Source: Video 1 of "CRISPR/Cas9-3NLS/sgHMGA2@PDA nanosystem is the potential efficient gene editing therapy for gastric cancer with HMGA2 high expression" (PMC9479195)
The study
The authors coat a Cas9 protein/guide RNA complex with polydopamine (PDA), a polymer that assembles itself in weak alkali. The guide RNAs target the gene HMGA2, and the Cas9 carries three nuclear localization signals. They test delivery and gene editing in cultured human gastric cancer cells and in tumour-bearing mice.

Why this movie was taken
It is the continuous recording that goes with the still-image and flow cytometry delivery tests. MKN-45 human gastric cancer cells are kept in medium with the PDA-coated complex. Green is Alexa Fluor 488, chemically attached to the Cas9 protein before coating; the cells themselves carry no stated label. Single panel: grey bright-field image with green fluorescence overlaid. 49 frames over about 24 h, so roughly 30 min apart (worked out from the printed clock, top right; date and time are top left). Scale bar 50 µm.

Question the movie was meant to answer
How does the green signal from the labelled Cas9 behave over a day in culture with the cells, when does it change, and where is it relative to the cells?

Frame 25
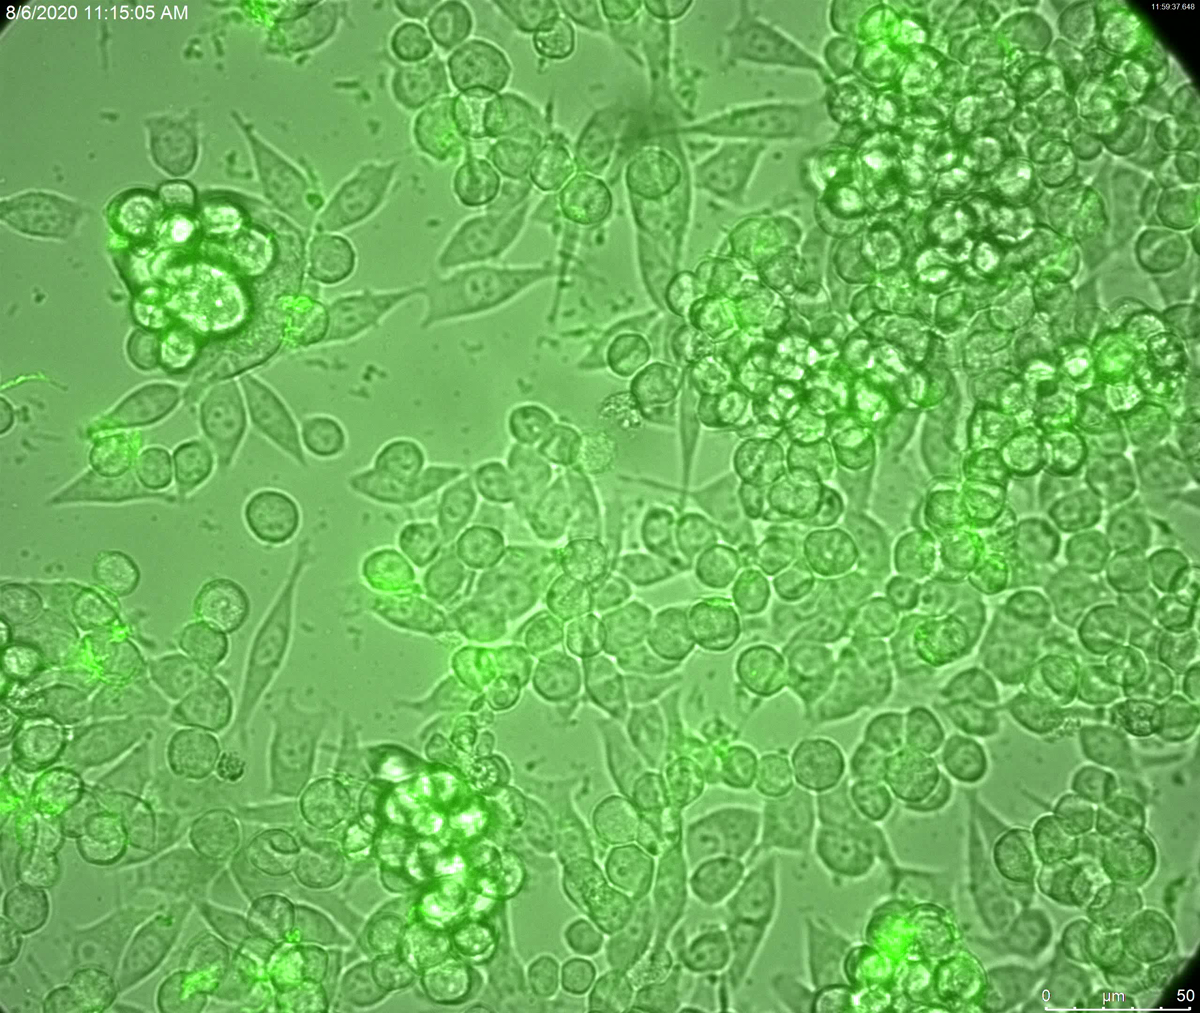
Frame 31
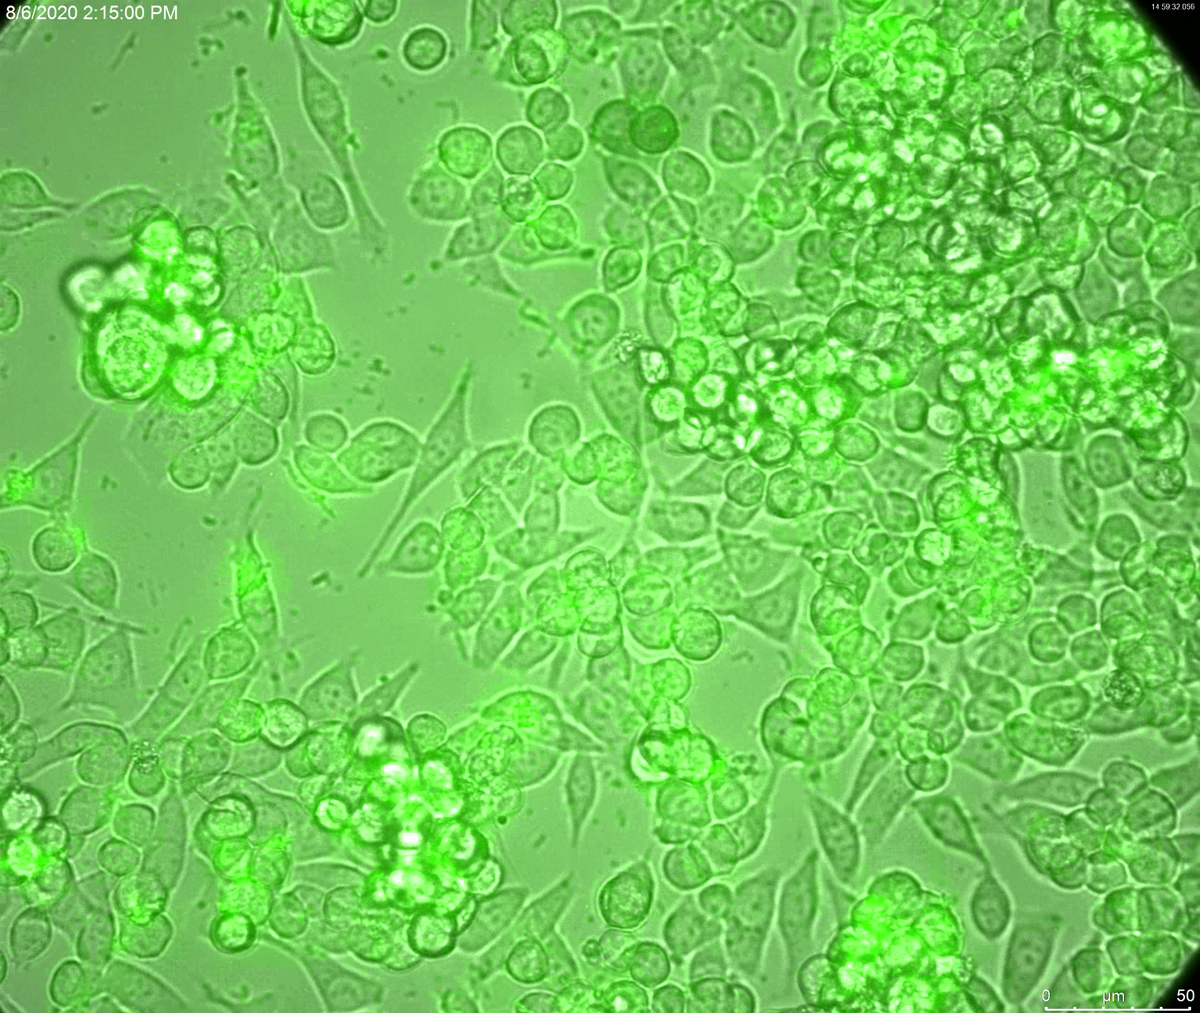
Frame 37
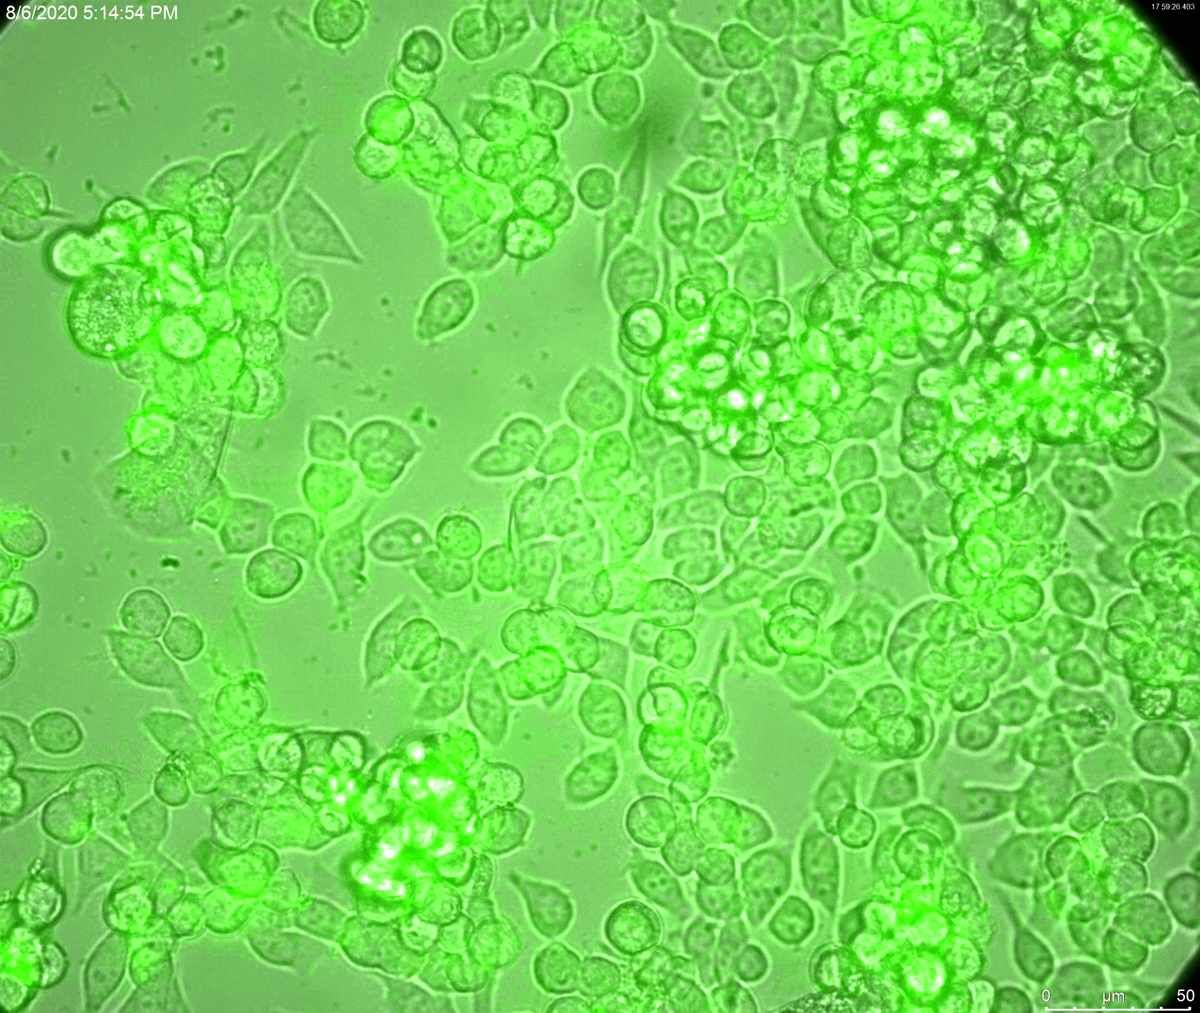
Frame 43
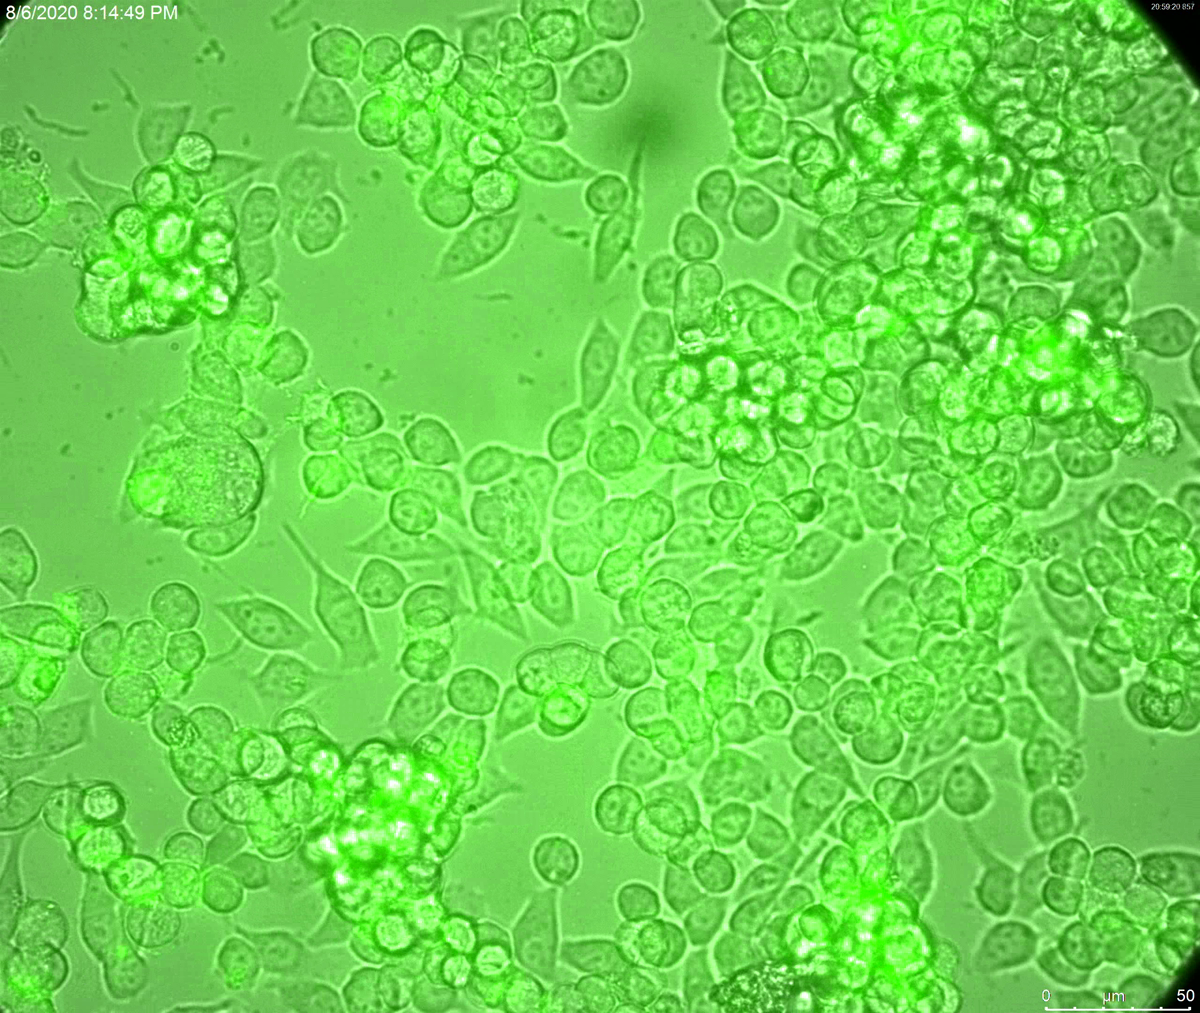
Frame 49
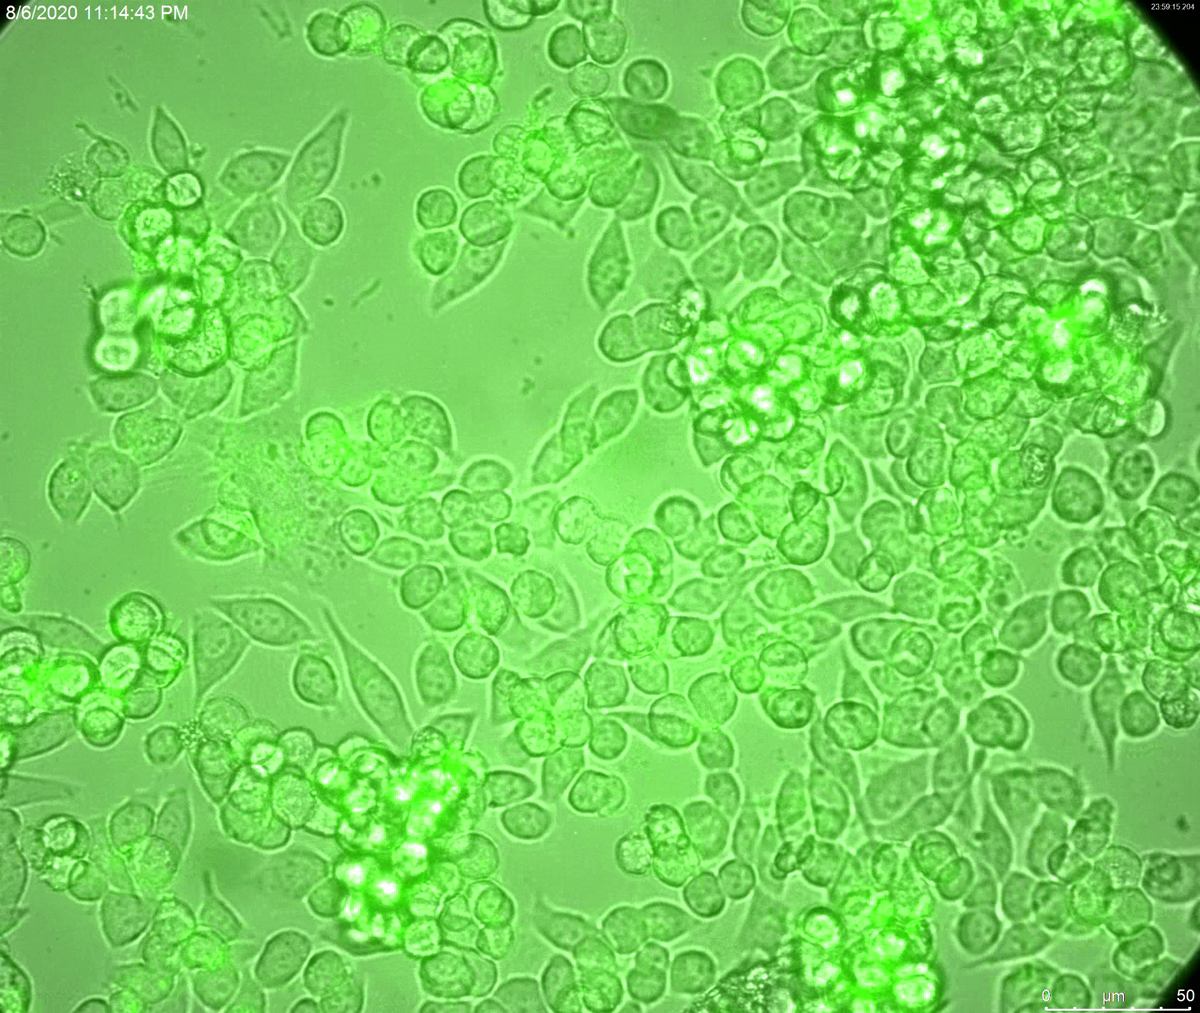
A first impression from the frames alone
Possible engulfment and breakdown of a Cas9-rich cell by the giant granular cell. Seen: a small rounded cell with strong signal moves out over the giant cell's margin. By frames 42-43, while the giant cell retracts into a dome, it lies largely within the dome's outline. At frame 46 its signal breaks into several bright beads, and by frame 47 it is dimmer and flatter. The giant cell then re-flattens with faint speckles. Known: entosis and efferocytosis produce a round cell inside a host, followed by fragmentation. Inference: the dome could be an engulfment posture, and Cas9 could reach the host second-hand inside another cell. Simple overlap plus death of the small cell is equally possible in a projection.

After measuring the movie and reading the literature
Bright cell blebs beside giant cell; engulfment unshown
One small, brightly labelled gastric cancer cell at the edge of a giant cell breaks into blebs within half an hour, probably dying, and nothing measurable in the movie shows that the giant cell swallowed it or gained its label.

The tests that would settle this, z-stacks with membrane and death markers, do not exist for this movie. What follows concerns one event: one small cell and one giant cell.

The first reader proposed that the giant cell engulfs a Cas9-rich cell and breaks it down. The sequence is real: a bright round cell leaves the aggregate near frame 36, reaches the giant cell's left rim, shares its outline in frame 43, breaks into beads in frame 46 and is a flattened body in frames 47-49.

Engulfment is not supported. In 8 of 8 frames from 38 to 45, part of the small cell's surroundings is bare dish. The evidence is strong in frames 40-42, about half the edge, and weak in frames 44-45, 2 of 12 sectors, where a spindle-shaped neighbour covers another part. A host layer thinner than about 3 µm would be missed. Only frame 43 looks enclosed.

The beads are not simply broken-up label. In frame 46, 532 of 2809 pixels are brighter than green light alone could make them, against 176 in the frame before, so they are largely refractile blebs. The giant cell shows no detectable gain: 19-31 units before, 20-28 after. Its speckles cannot be interpreted, because compression makes red and green texture identical even before the signal appears.

Death is the likeliest cause of the blebbing, but not certain. Elsewhere in the field a cell that appears to divide blebs for one frame and round, intact cells follow. The focal cell's blebs are larger and brighter and leave no clear daughters, which favours death; I put division at 15%.

One feature does resemble entosis: published hosts are flat, then round, then flat again. Those inner cells are covered by host membrane and degrade in stages of about 1, 7, 3, 3 and more than 24 h. Here at most 1.5 h separate the enclosed-looking frame from break-up. Round cells also overlap flat neighbours elsewhere.

The source paper's six figures, supplement and the passages on Video 1 show no such event, and Video 2 cannot test it. Uptake of the remains, perhaps by the crescent-shaped neighbour they overlie in frames 48-49, is not excluded, but nothing shows it. This is probably one ordinary cell death, of low interest.

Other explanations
(a) Division rather than death: 15%. For: the cell at (165,930) blebs for one frame around an apparent division and round cells follow; the focal cell is round through frames 36-45, shows a diagonal line in frames 37-38 and 44, and more than one profile lies there in frames 48-49. Against: the line in frames 37-38 continues the giant cell's edge seen through it; frame 46 is more extreme than the comparator (red sd 37 against 30; 194 against 36 pixels above 170); no two clear daughters.
(b) Entosis or other live engulfment by the giant cell: 5%. For: frame 43 outline; host flat, round, flat again as in PMC5624876. Against: dish contact in all 8 frames 38-45, at most 1.5 h from frame 43 to frame 46, against published stages of about 1, 7, 3, 3 and more than 24 h.
(c) Uptake of the remains afterwards: crescent neighbour 10%, giant cell 5%. For: a round profile and green spot overlie the crescent cell in frames 48-49. Against: overlap, or the crescent cell's own nucleus (visible in frames 42-45), looks the same; host green flat.
(d) Compression or focus artefact making the beads: under 1% (luminance test; neighbours look unchanged).

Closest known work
Nearest opened: PMC5624876 (passages), entosis in adherent A431 and MCF7. Same: a round cell at a host that rounds and re-flattens. Differs: inner cell shown by electron microscopy to be fully covered, and degraded over many hours; here break-up takes under 30 min with part of the cell's surroundings free.
PMC5505699 (opened at passages): mitosis-driven entosis in adherent cells; inner cells die apoptotically or not. Differs: entry during or just after mitosis, with confocal proof; neither is shown here.
Not opened, listing only: PMC11269155 (giant cancer cells, cannibalism named as one origin); PMC12384366 (apoptotic contraction and blebbing in HeLa). Searches for MKN-45 entosis and cargo transfer by engulfment returned no matching case.
Left as new: nothing established; one blebbing event in MKN-45.

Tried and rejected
Red >200 search for similar bursts: missed frame 46 itself, so uninformative. Local-contrast search: recovers frame 46 as number 5 but the hits I could see were mostly moving or overlapping cells, so no death rate is given. Red-green texture correlation as proof that host speckles are granules: withdrawn, because it is 1.00 before signal. Mean bead brightness from a red-thresholded mask: circular, replaced by the luminance test. Blebbing as proof of death: withdrawn after the dividing comparator. No control movie exists.

